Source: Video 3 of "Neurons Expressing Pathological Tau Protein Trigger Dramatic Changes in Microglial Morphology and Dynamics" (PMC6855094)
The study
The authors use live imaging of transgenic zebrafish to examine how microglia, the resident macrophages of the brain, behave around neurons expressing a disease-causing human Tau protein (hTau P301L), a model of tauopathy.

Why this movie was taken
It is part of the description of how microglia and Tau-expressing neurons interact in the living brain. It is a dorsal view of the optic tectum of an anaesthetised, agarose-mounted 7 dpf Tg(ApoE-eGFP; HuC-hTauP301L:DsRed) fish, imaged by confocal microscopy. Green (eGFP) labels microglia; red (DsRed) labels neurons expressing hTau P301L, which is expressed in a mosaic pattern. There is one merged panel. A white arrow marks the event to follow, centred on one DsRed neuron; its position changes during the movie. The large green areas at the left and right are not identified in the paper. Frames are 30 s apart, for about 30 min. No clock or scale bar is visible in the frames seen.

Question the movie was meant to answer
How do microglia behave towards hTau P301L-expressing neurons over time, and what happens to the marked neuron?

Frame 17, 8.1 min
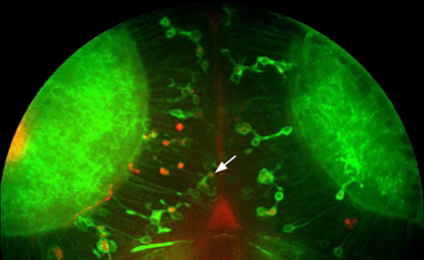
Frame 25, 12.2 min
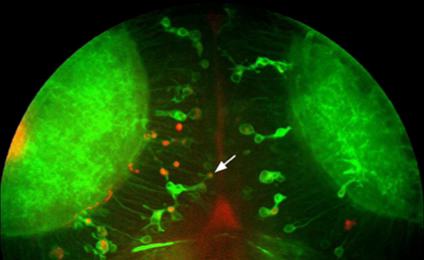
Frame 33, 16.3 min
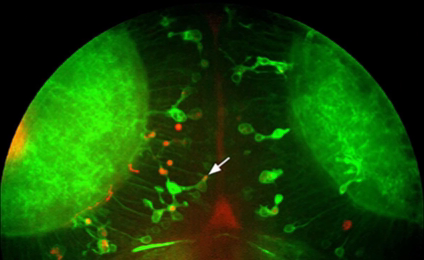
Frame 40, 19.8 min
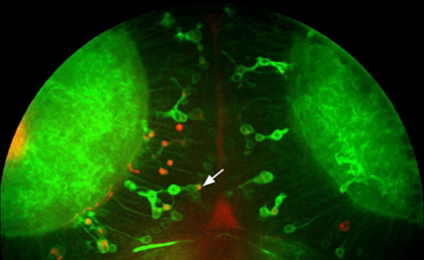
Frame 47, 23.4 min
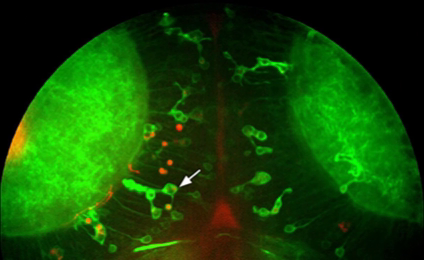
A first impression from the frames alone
The pull on the neuron starts only after a bright eGFP mass couples to the process: body arrival, or one microglia taking over another's target. Frames: a dim eGFP compartment holds the neuron almost motionless for about 12 min. Bright eGFP arms appear beside it from about 10 min and are bridged to it by 12.2 min. The neuron is then reeled in, and the dim compartment ends up at the bright body. The order (connection, then pull) is clear, and the brightness step between dim and bright parts is large. Inference: the holding structure may be a distal outpost that cannot generate enough force until the cell's main mass comes close. Alternatively, a second, brighter microglia may capture the dim compartment together with its cargo, which would be a hand-over or microglia-on-microglia engulfment. The usual picture of one cell extending a branch to one target does not predict a 12 min hold that ends when a mass arrives.

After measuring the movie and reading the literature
Neuron is reeled in after microglia's bulk arrives
In one event, a Tau-expressing neuron sat still for about 11 minutes beside a faint green compartment, then began to be drawn in within about a minute of a bright, mobile microglial mass visibly joining that compartment; none of five other sites examined in the same movie cleanly repeated this order, so it is not shown to be a rule or a cause.

What cannot be tested comes first: this is one merged optical view of one event, so whether the mass is needed for the pull, whether one or two cells act, and whether a link existed at another depth remain open.

The observation is real. For 11 minutes the marked neuron does not move (scatter 0.2-0.4 px; drift at most 0.3 px). A thin green process from a faint compartment touches it from frame 1, and bright specks probe nearby from about frames 7-9. At frames 22-25 bright lobes swell beside the compartment while the bright cell below dims; a continuous in-plane link appears at frames 23-24 and the neuron's motion breaks at frame 23. The compartment's edge shifts first and the neuron follows. Then come a pause, entry of the neuron into the compartment (frames 33-37), another pause, and transport of both to the bright body (frames 40-44). No compartment is left behind.

The simplest reading, inferred, is one cell moving its contents between compartments: faint rings on thin necks beside bright, mobile masses recur in this movie. A hand-over from radial glia, known in retina, fits the compartment's dim base but not its brighter apex, red content and disappearance. A second microglia is not excluded; the compartment does lose signal at the join, although the loss had begun earlier.

That the mass causes the pull is not supported as a rule. Of five other sites, none cleanly repeats the order. A neighbouring neuron starts moving at frame 19, before the join. Another red body is contacted by the arriving mass and moves 1 px or less. A yellow body lies against bright bulk at frames 26-34 almost unmoved, shifts 5 px as that bulk relocates, and is engulfed at frames 54-60 with the main mass elsewhere, though a small arm appears there. A mass joins the top ring at frames 15-18 and the ring hardly moves. At the right ring the lobe comes to the ring. The five other movies opened cannot test the order.

The paper reports capture and drawing-in; Figure 3's time zero is about frame 25, after the join, so hold and arrival are absent. The nearest known result is that centrosome and endosome movement into one branch predicts successful engulfment in zebrafish tectal microglia; body shift during engulfment is also known. What is left as new is one well-timed example, compatible with that scheme.

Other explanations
1. Radial glia to microglia hand-over, about 12%. For: compartment base (81-94) is as dim as the neighbouring tailed cell (79-88), near the midline; such hand-over is published in zebrafish retina. Against: brighter apex (140-154), DsRed already present (up to 114), it moves, encloses the neuron and vanishes while the neighbour stays.
2. A second microglia takes over or engulfs the first, about 10%. For: no in-plane link before f23; compartment signal drops from 4.2k to 2.4k at the join. Against: signal was already falling; disconnected-looking arms and dim rings are common here. Not excluded.
3. Coincidence or a common trigger (detachment of the neuron or a local signal causes both arrival and pull), about 10%; one event cannot separate it. For: the neighbouring neuron moves from f19.
4. Artefact, about 3%: drift at most 0.3 px, no repeated or jumping frames; a focus contribution to brightness remains possible.

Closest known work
Nearest: PMC9674339 (opened, passages), eLife 2022: zebrafish tectal microglia engulf about 70% by branches, the phagosome forms at the tip and is then transported to the body; targeted movement of the centrosome into one branch predicts success and is called rate-limiting; an endosome cloud follows; aborted attempts lack it. Same: contact, commitment of cell resources to one branch, engulfment, transport. Differs: 3 dpf, no Tau, centrosome and endosomes rather than bulk cytoplasm. Left as new: a single timed example of an 11-12 min hold ending as bulk arrives; I did not find that in the passages read.
PMC10820749 (opened, passages): Mueller glia hold a dying cell and hand it to microglia, with glial material. Differs: retina, two labels prove two cells.
PMC4553390 (opened, passages): spinal microglia protrude to an ablated neuron, 'shifting the whole microglia body', about 27 min to engulf. Differs: no timed hold then pull in the passages read.
PMC11524473 (search abstract only): microglia cannibalism; bears on the two-cell rival.
PMC6855094 (opened): source.

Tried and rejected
Brightness step as proof of two cells: rejected, lasting steps across thin necks occur elsewhere here. Green conservation as proof of one cell: sum not conserved, pixels saturate, suggestive only. Radial glia as holder: site goes to background, nothing left behind. Drift: at most 0.3 px. Compartment peak values from f33 and the neuron point at f43 are affected by the drawn arrow or the tracker and were not used. Other movies for repeats: unsuitable. Not done: a significance test of the join/pull coincidence; with one event it would carry little weight.

